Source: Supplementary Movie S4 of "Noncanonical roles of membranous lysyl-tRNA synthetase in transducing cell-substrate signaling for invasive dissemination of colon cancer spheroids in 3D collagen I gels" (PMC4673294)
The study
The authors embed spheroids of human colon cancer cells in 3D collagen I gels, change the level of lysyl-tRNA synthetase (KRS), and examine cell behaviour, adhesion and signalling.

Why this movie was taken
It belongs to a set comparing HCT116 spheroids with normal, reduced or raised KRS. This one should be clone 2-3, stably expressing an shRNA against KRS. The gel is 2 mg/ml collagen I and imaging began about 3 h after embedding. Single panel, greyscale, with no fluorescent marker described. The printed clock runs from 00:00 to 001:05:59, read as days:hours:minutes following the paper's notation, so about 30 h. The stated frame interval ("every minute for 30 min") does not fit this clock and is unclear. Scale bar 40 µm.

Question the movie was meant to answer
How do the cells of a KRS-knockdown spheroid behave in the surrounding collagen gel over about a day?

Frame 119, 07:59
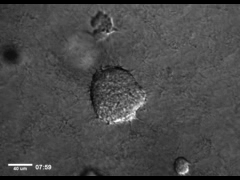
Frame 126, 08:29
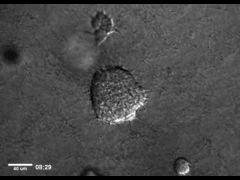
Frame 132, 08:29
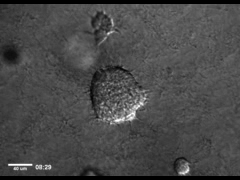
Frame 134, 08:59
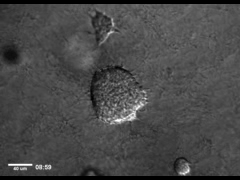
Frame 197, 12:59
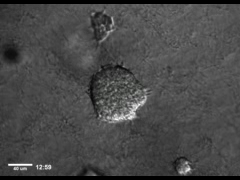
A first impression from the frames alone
Separate cell groups change behaviour in the same few hours. Frames and notes: from about 08:29 the spheroid's corner sends out spikes while the upper cluster extends its wedge. At about 10:30-11:30 the corner withdraws, the cluster loses most side processes and blunts its tip, and the lower body changes from smooth to lobed. The left-flank collagen also begins to reverse its drift after about 11 h. These groups are not visibly joined. Inference: a shared cause is possible, such as a soluble factor, a medium or temperature change, accumulated light dose, or a mechanical signal through the gel. Coincidence among a few objects is a serious rival. If the cause is external, the late quiet phase should not be credited to low KRS.

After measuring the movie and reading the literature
Cell clusters settle down, but not in step
In one film of colon cancer cell clusters with a gene turned down, three neighbouring cell groups go from restless to quiet over half a day, but they do so at staggered times, and none of five related films shows the same field-wide switch.

What could not be tested comes first. There is one field, one focal plane, no temperature or light record and no second film of this clone, so no cause can be settled.

The film shows a compact cluster of KRS-knockdown colon cancer cells, a smaller cluster above and a small body at lower right. The first reader saw these and the collagen change in the same few hours and suspected an outside cause.

Most of the individual changes are there. The window holds about ten distinct images, one every half hour. The corner grows spikes from about 08:29, reaches furthest at 10:00-11:30 and is smooth by about 15:00. The upper cluster grows a wedge and blunts it (by eye, not blind).

The synchrony is loose. The upper cluster loses its left process by 09:29 and its tip grows again at about 13:00-14:30 while the corner retreats. The small body lobes over several hours. Spikes were present around the main cluster from the start. Of seven regions measured, five gave a usable fall in activity: 9.75, 10.75, 11.25, 11.75 and 13.75 h. Two lie inside the claimed hour. Against my reading, the upper cluster and small body do overlap, small-body activity correlates 0.43 with the left rim, and all three objects end quieter.

The collagen reversal is mostly a shift of the picture: far gel moved at least as much as near gel. Its start near 10:30 keeps a disturbance of the dish possible.

None of five sister films shows this switch. Clone 2-2 goes from smooth to spiky and the main 5-4 cluster keeps its spikes, although some 5-4 satellites quieten.

The paper calls such clusters static. Its Figure 1A uses this field, but by eye its 0:00 panel looks like the film's end and its 6:00 panel like the start, so the spiky-to-smooth change cannot be followed there. Figure 5E originally used the same field as the mock control; an erratum reports the duplicate video and corrects Figure 5E. Transient spheroid protrusions are described in another cell line.

My inference is separate local protrusion cycles over a slow decline, about 60%. A shared outside cause is unsupported rather than excluded, and this one field cannot credit the late quiet to low KRS.

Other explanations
1. Disturbance of this dish or stage near 10:30 (about 17%). For: frame shift 10:30-13:30; cluster and small-body steps at 10.75-11.75 h. Against: left-process loss and left-rim step come earlier, corner step and tip re-extension later. A common shift of about 0.4 px at 04:30-06:30 was not followed by quieting. Methods state constant 37 C, 5% CO2; no log.

2. Light dose or culture decline (about 10%). For: gradual quieting of 3 of 3 objects. Against: S3 becomes more active and S5's main spheroid keeps spikes to about 28 h; doses and sessions unknown, and some S5 satellites quieten.

3. Slow focal change hiding spikes (about 7%). For: single plane, out-of-focus blob contrast changes. Against: steady gel texture, disc edge and body texture.

4. Mechanical or soluble coupling between groups (about 6%). For: partial overlap in time. Against: staggered order; no gel displacement centred on the spheroid beyond about 0.2 px. Soluble signals untested.

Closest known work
Nearest: PMC13768457 (opened, passages): MDA-MB-231 spheroids first extend many transient protrusions that extend, retract, merge and split over about 20 h, with inward matrix displacement. Same: transient early protrusions from spheroids in matrix. Differs: breast line, other gel, and they go on to invade. Left as new here: only a description of such a transient phase in one non-disseminating 2-3 field.

PMC4673294 (source; passages, Figs 1A and 5D-E, S1): same field, called static; spikes and timing not described in the passages found.

PMC4872792 (erratum, opened): duplicate video and Fig. 5E correction.

PMC11053316 (opened, passages): colorectal spheroids in collagen, calls HCT116 non-invasive without TGF-beta; actin nucleators, not timing between clusters.

PMC8358442 (opened, passages): ovarian spheroids become smooth and immotile with a basement-membrane-like coat; in suspension. Only a possible mechanism.

PMC10605924 (not opened, search opening only): long protrusions through basement membrane.

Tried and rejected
Automatic rim-spike energy: mask swallowed the spikes and missed what the eye sees; discarded. Kymograph fronts: missed visible processes; not used. Tip tracker crashed. Drift in S1, S2 and S6 too noisy to compare. Raw activity ratios between movies lack gel subtraction; rough comparison only. Gel relaxation by displacement map: outward residual 0.19 px near, 0.16 far, so weak and not local. The first hand-in left Fig. 5 unopened; opening it showed the field used twice, already corrected by erratum.

